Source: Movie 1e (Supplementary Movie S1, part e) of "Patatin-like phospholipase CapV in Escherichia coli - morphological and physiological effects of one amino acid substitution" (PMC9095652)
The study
The authors express CapV, or a variant with one amino acid changed (CapV Q329R), from an arabinose-inducible plasmid (pBAD28) in E. coli K-12 MG1655. They compare the bacteria with cells carrying the empty plasmid, looking at cell shape, motility and other traits.

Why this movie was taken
It is one of six parts filming live cells (empty vector, CapV or CapV Q329R, each at 4 h and 6 h after induction). By its caption letter this part is MG1655 with wild-type CapV, 6 h after induction with 0.1% L-arabinose in TB medium at 37 °C. The match rests on caption and file order only; no label is visible in the frames supplied, so a mix-up between parts cannot be ruled out. Single panel, transmitted light microscopy, no fluorescent marker. The field of view shifts against a black border between the first and last frames. Frame interval and scale are not given.

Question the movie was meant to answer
What do the cells look like at this time after induction, and do they move by themselves or not?

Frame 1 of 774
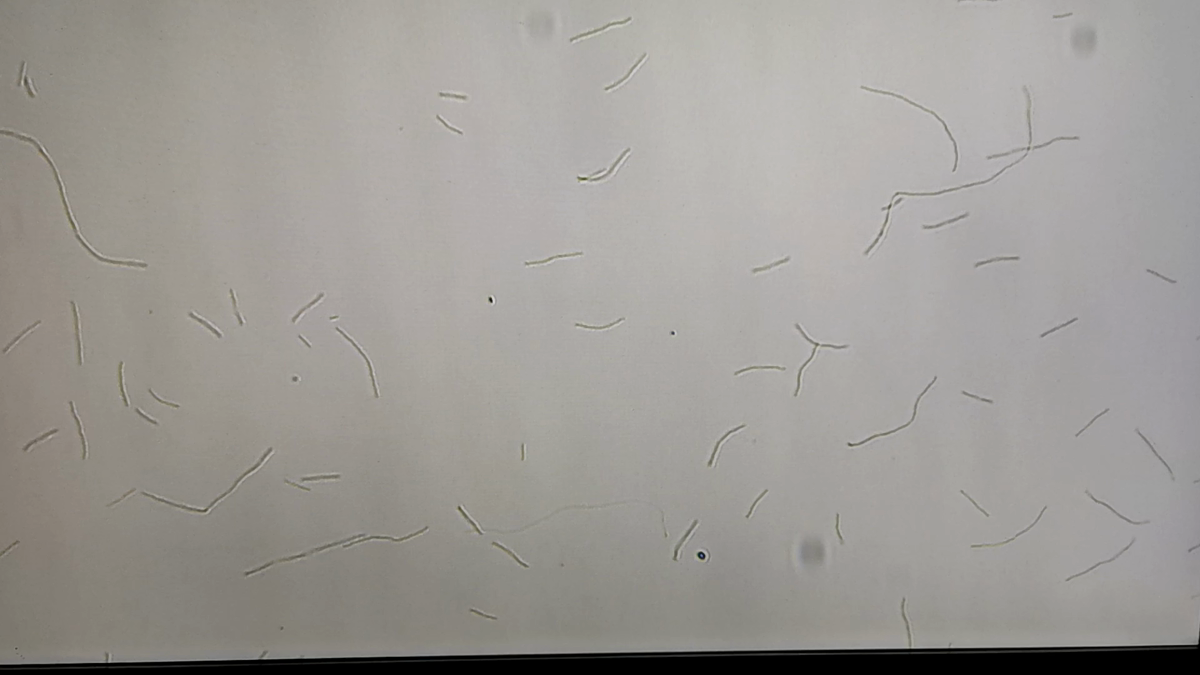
These are E. coli cells in which arabinose should be driving CapV from the pBAD promoter. CapV is a patatin-like phospholipase that cuts fatty acids from membrane lipids; the nucleotide signal cGAMP switches it on (shown for the Vibrio cholerae enzyme, PMC6401482). K-12 is not known to make that signal, so wild-type CapV would be expected to have little activity here. Normally a rod elongates, segregates its chromosomes, and divides at midcell through an FtsZ ring, while rotating flagella let it swim.

Division is already failing or delayed in most cells: even the shorter rods are mostly long, and the longest filaments are many times their length but of similar width. The typical cell is over three times as long as the rods in the paper's movie listed as empty vector at 6 h, at much the same apparent width, so elongation has outpaced septation. The long cells show no obvious constrictions, though unresolved septa cannot be excluded. Several bend or kink, and the branched shapes are probably overlapping cells. One very faint long filament may be a cell that has lost its contents, or one out of focus.

Such filamentation is surprising for inactive CapV. It could reflect residual activity, expression stress, or a swapped part, perhaps Q329R: the file order cannot be trusted, since the files listed as parts a and b are short fluorescence sequences, not light microscopy. Motility cannot be judged from one frame.

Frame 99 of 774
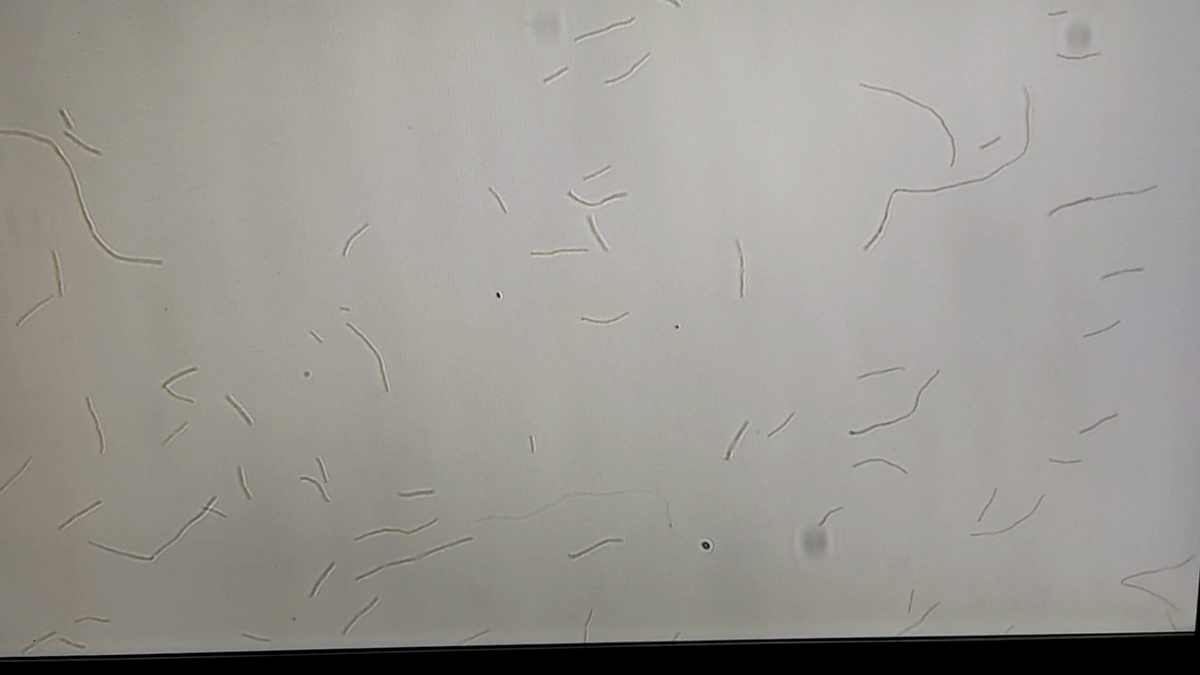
Two motions already act together: most free cells travel along their own long axes, while a slower current carries everything loose sideways. The longest filaments hold their places, probably stuck to the glass. Once the current is allowed for, about four in five movements lie within 30° of the cell's axis, where chance would give one in three. Axial travel in conflicting directions, including by cells leaving one cluster, points to flagellar thrust. The kinked filament slides sideways with its bend preserved, in roughly the direction of that current, so it is probably carried passively. None shows the fast straight run broken by a tumble expected of vigorously swimming E. coli. Without a frame interval, true speeds are unknown.

Many free bent cells also flip their curvature again and again, which attached cells almost never do. This fits rigid bent bodies rolling about their long axes, as swimming E. coli do when the body counter-rotates against turning flagella.

The Y-shaped cluster has come apart into separate cells, supporting overlap rather than branching. The long filament near the lower edge was two cells lying partly alongside each other; one slides away while the other stays attached. No division or lysis is visible.

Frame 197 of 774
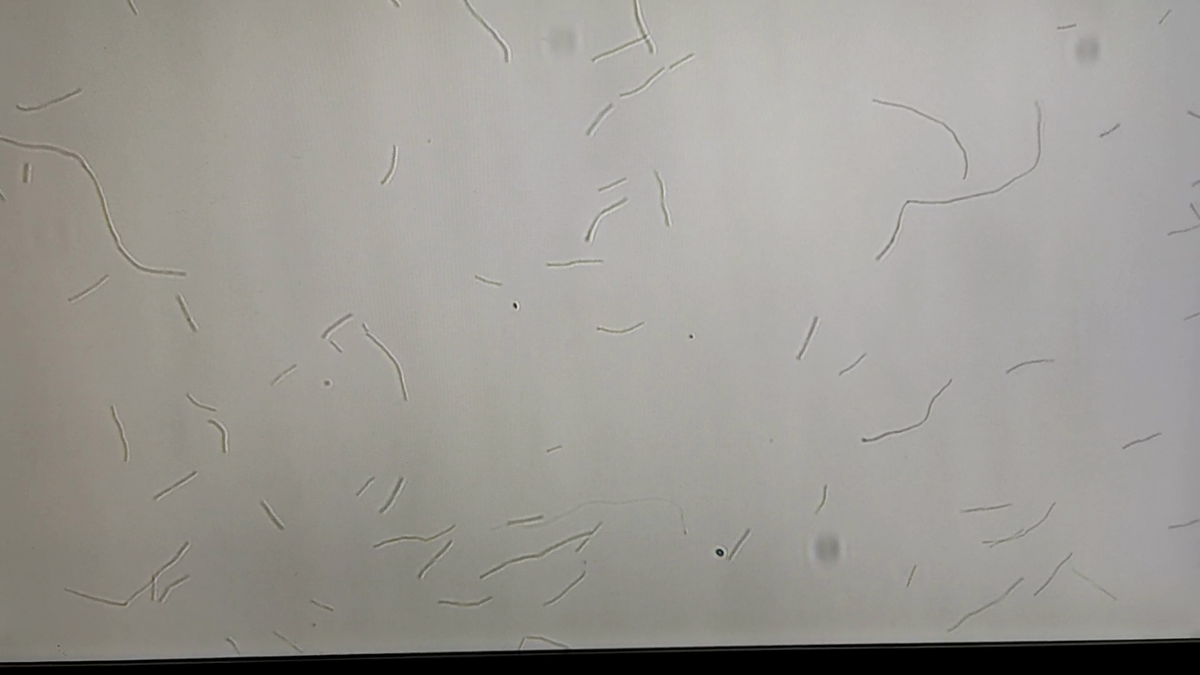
Some shorter cells are probably swimming, because they progress steadily along their own long axes and in different directions. One rod that began beside the long anchored filament travels roughly four body lengths and crosses the filament's free end, while its shorter neighbour crosses to the filament's other side, turning as it goes. Both pass without displacing the filament, so they probably move in a different plane. Elsewhere, rods advance obliquely away from each other. A single drift cannot produce this.

The kinked filament serves as a rough tracer for the current. Its path happens to run along its longer arm, but its bend never turns over and it moves in the same direction as the drift that other cells share, so passive carriage remains the better reading. The swimmers' own axial speed is roughly three times that shared drift.

The longest filaments and the faint one stay fixed relative to attached specks, as expected if they adhere to the glass. The V-shaped pair separates at its tip, which fits touching cells better than branching. The traceable cells show no clear elongation, division or lysis.

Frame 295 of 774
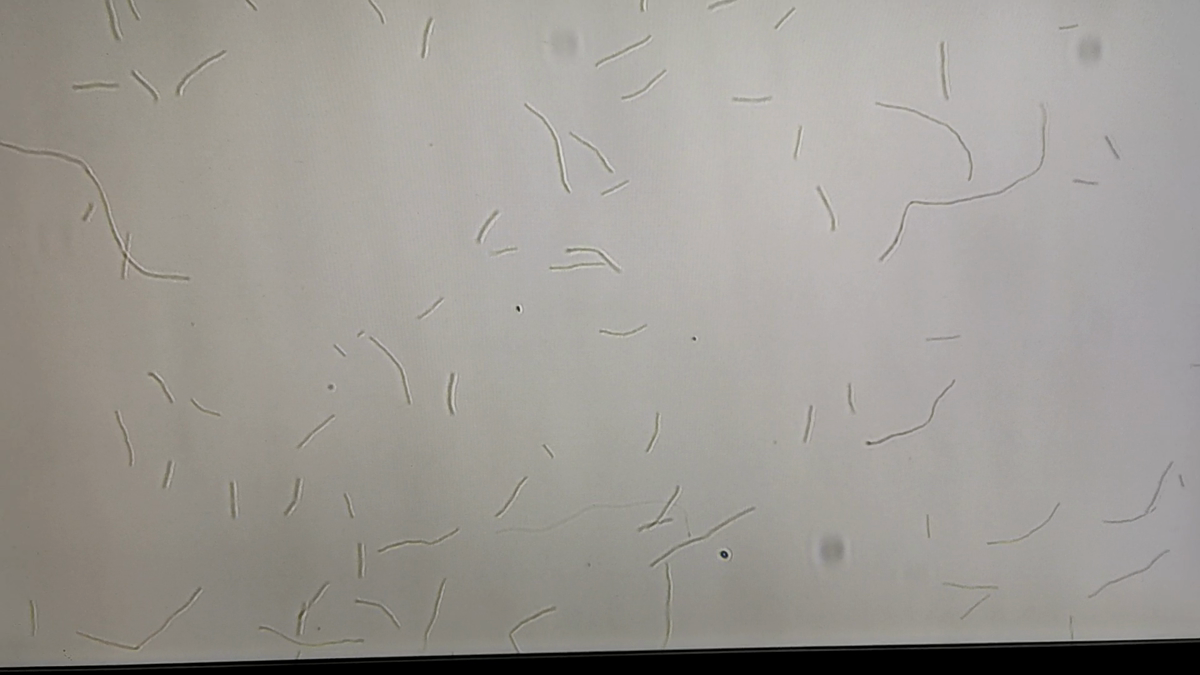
Swimming, rather than flow, explains most of this movement. Many loose cells, short and long, travel in roughly the same oblique direction, yet they move along their own axes, and the sideways drift they share is weak, about a quarter of their axial speed, and points another way. The kinked filament reports the same current: its path has swung round since earlier, as the shared drift has. One filament near the upper edge slides opposite to the majority, nearly along its own axis, while a rod to one side of it travels outward. Changes of pace typical of runs and tumbles are absent.

A bent cell shows the motor's other effect. It advances lengthwise past an anchored curved cell while its bend flips from side to side several times, so it probably rolls about its long axis. Swimming E. coli roll because the body counter-rotates against the flagellar bundle; shear near glass could also roll a bent rod, but the current here is slow.

Mid-length filaments travel too, so filamentation alone does not immobilise cells; the longest remain attached. No division or lysis is evident.

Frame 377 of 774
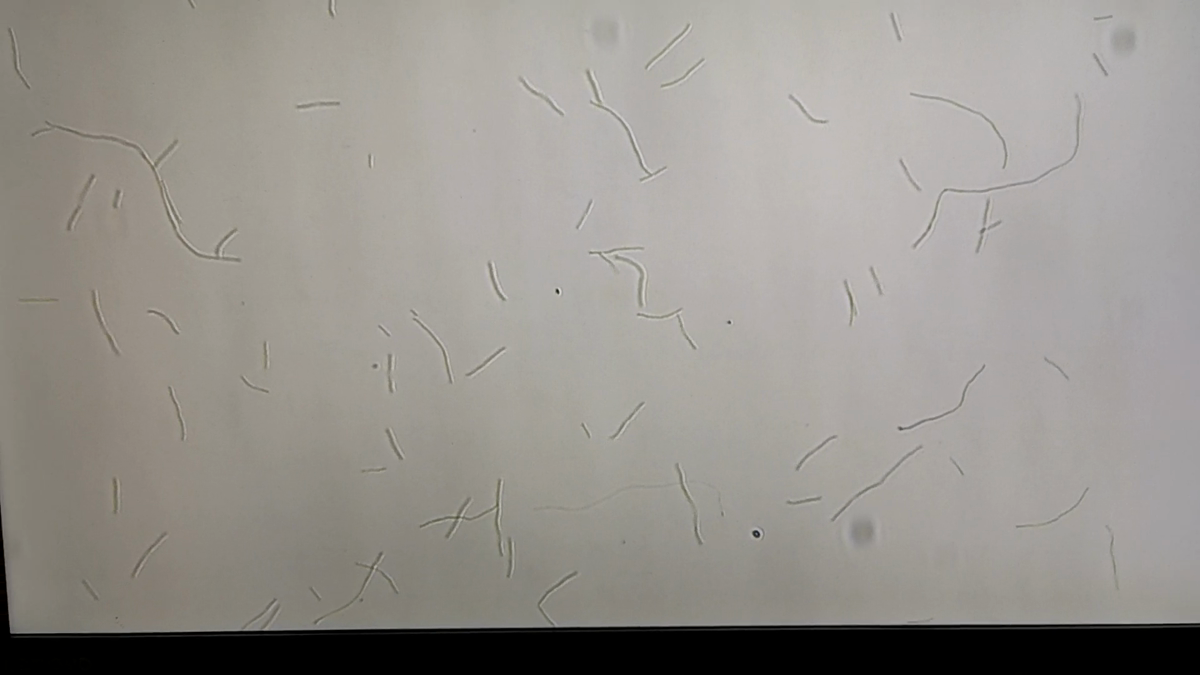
Self-propulsion looks still more likely. Neighbouring cells travel along their own long axes in conflicting directions. A straight, moderately long filament advances almost three body lengths at a steady pace, passing two anchored filaments without disturbing them, so it probably swims at another depth. Meanwhile a short rod crosses its path nearly at right angles, another rod heads the opposite way, and other cells move outward.

Two short rods curve in opposite directions, and each body turns to follow its path, as expected when flagella push along the cell axis. In other work, E. coli elongated about twofold by blocking division still swim and perform chemotaxis (PMC6877613). Recirculating flow could still align elongated cells with its streamlines, so this is not proof.

The new "branches" on the long anchored filament are probably overlapping rods. No division or lysis is evident.

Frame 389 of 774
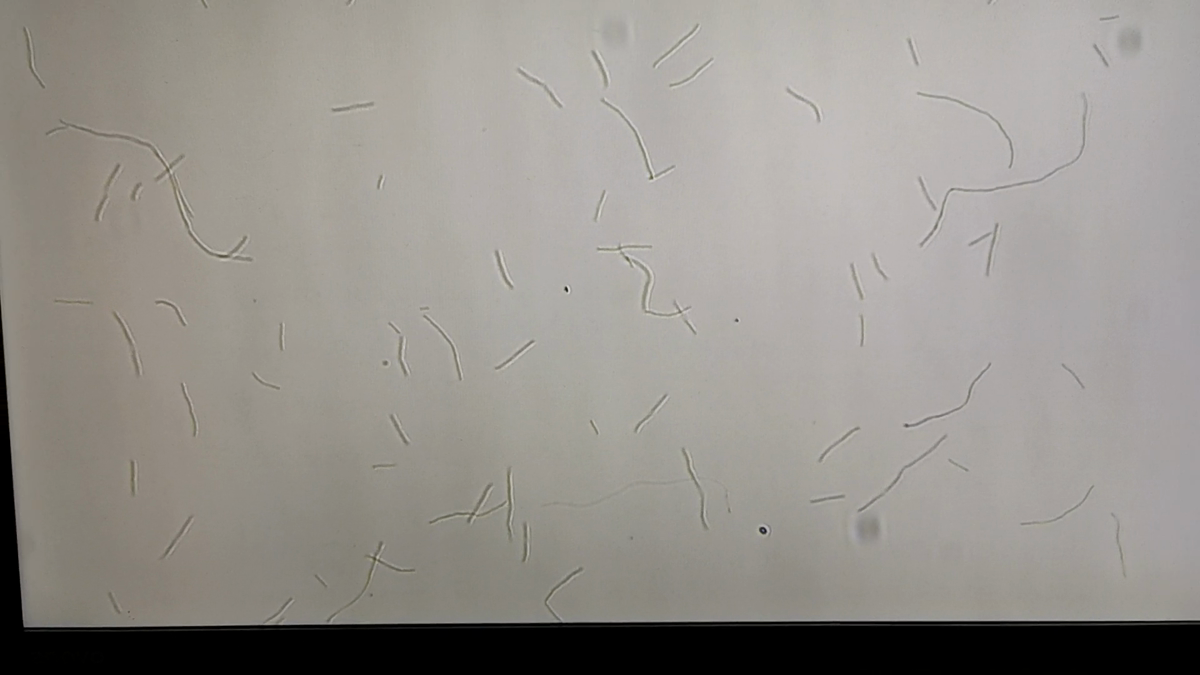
Some cells are now very probably driven by their own flagella. One short bent cell gives the clearest sign: its bend straightens, reverses, straightens again and returns to its original side, as expected from a full roll about the long axis, while the cell hardly moves relative to nearby attached cells. Shear could roll a drifting rod, but it explains less well a rapid roll with so little travel. Counter-rotation of the body against turning flagella fits better; why it yields little progress is unclear, perhaps because of weak bundling or surface contact.

Nearby, a longer curved cell advances lengthwise as its curvature waxes and wanes, while a wavy filament travels lengthwise in a conflicting direction. Other neighbours stay put, so motility is mixed.

One rod that resembled a branch now crosses the long anchored filament, and another crossed pair has separated, confirming overlap there. No division or lysis is evident.

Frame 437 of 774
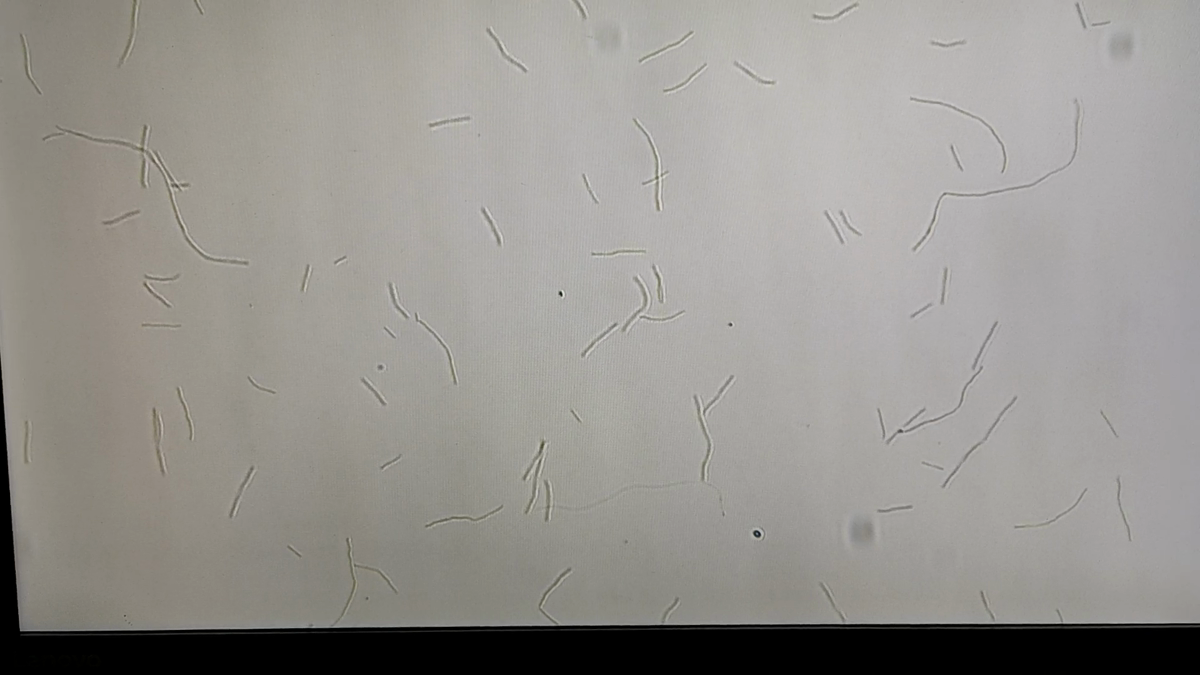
Opposing lengthwise movement makes flagellar propulsion more convincing. A long wavy filament advances about one and a half body lengths while a short rod comes steadily the other way along almost the same line, and the two slide into overlap without deflecting each other. A filament right beside them stays put and is probably attached. One current cannot drive close neighbours head-on; flow that reverses with depth still could, though both cells look similarly sharp. The bent cell flips its bend again and then straightens with little net travel, which fits continued rolling.

The filaments thus appear able to swim despite their delayed division, although slowly relative to their own length and without clear tumbles.

Branching loses more support: the rod at the end of the long anchored filament departs, its curvature reversing as it goes, and the zigzag shape separates into distinct cells. A new Y forms where a travelling rod meets a filament. No division or lysis is evident.

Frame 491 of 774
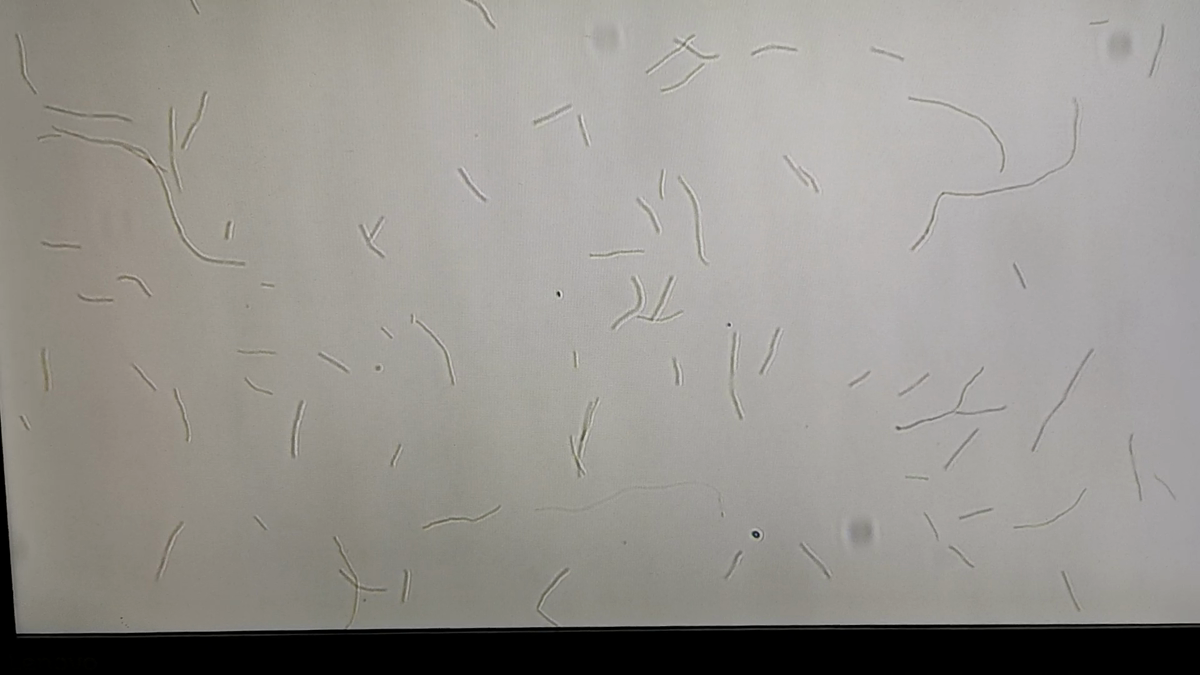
Neighbouring cells keep travelling along their own axes in conflicting directions, which strengthens the case for flagellar swimming. One mid-length filament slides away from an overlapping shorter rod and advances nearly two body lengths. Its slight bend reverses on the way, consistent with rolling as the body counter-rotates against its flagella. A similarly long cell nearby moves about one body length the opposite way, a third rod runs roughly crosswise to both, and the filament between them stays put, probably attached. One current cannot do this, though sheared or recirculating flow is not formally excluded. Progress remains smooth, without clear tumbles.

The overlapping pair briefly lined up like one longer filament before parting. This resembles division, but the two cells already lay side by side, so it was a passing encounter; single frames can therefore overstate filament length. The V-shaped pair crosses and separates, and the Y noted last time has come apart, again showing overlap rather than branching. Neither septation nor lysis is evident.

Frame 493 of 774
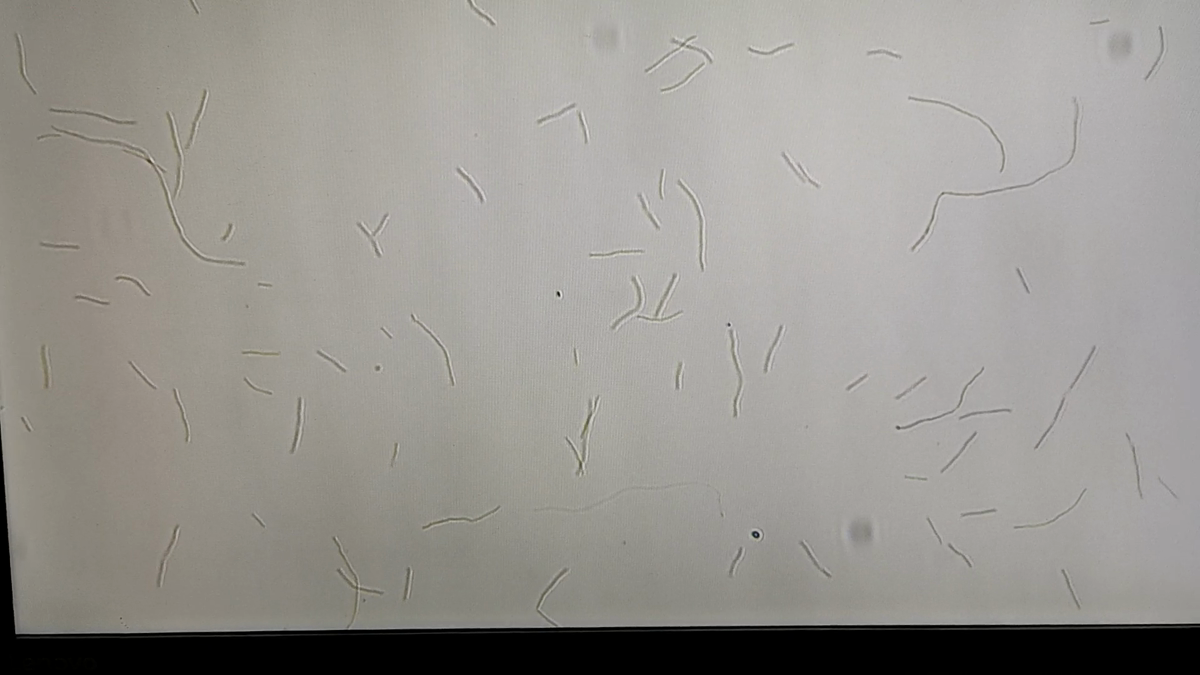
Many free cells are probably rolling about their long axes, and they turn much faster than they advance. Over only two frames, an arched rod near the upper edge turns its arch over, a curved short rod straightens, and a mid-length filament reverses its curvature, all with travel of a small fraction of a body length. Two straight-looking filaments become wavy, as expected when a gently helical or bent body turns to show another side. The long attached filaments and several other cells keep their shapes, so image jitter is not the cause. Unsynchronised, rapid turning fits counter-rotation against working flagella better than drift, which strengthens the case for active swimming well beyond the one bent cell described earlier. Passive bending seems less likely but is not excluded, and turns cannot be counted at this sampling.

One arm of a Y-shaped group slides clear of the others, again showing overlap rather than branching.

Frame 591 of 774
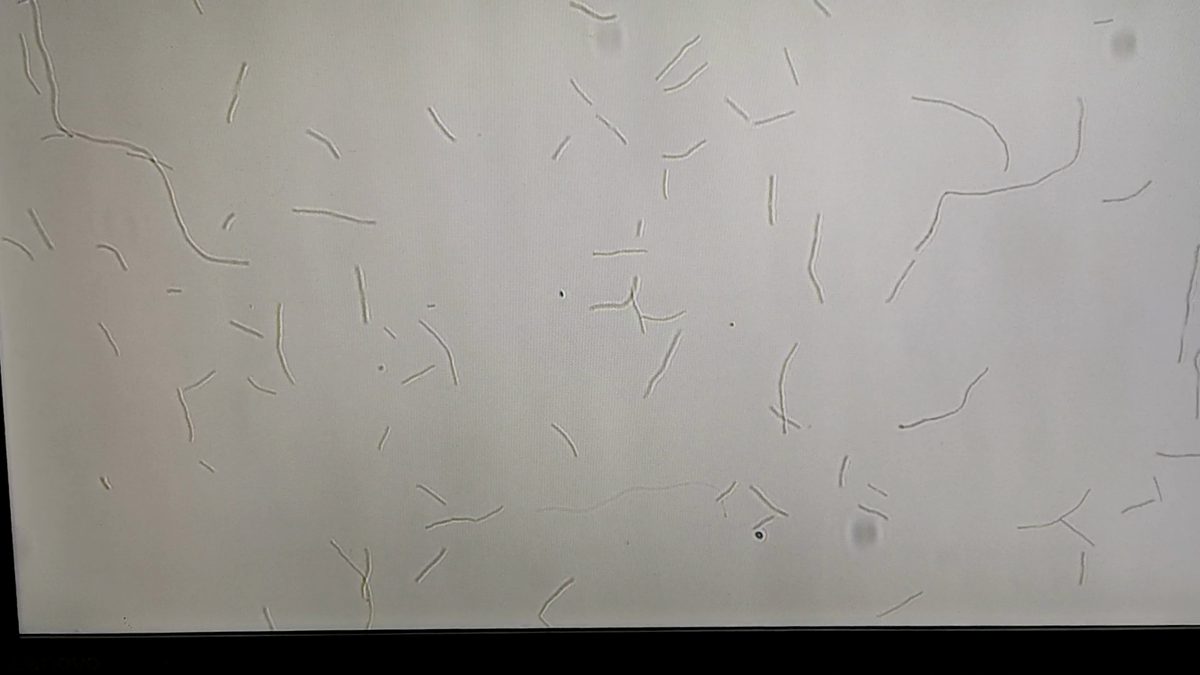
Flagella very probably keep driving many of the free cells, including mid-length filaments, while a strengthening drift carries them sideways at about half their axial speed. A filament lying alongside the long anchored one slides about three body lengths along its own axis, partly helped by that drift. Beyond it, two more filaments pass in nearly opposite directions, each moving lengthwise, and one covers about two and a half body lengths at a steady pace. The anchored cells between these routes stay put. Nearby, the arched cell barely travels while its arch inverts and then returns, repeatedly, again as expected from rolling near the glass. Clear tumbles are still absent.

The long anchored filament seems to grow much longer, but it has gained a neighbour. A second long filament enters over the field edge, drifts largely broadside, and comes to rest with its end against the anchored filament's free end, whose own shape and place do not change. New hooks and Y shapes form where travelling rods meet stationary cells, again contact rather than branching. Neither septation nor lysis is evident.

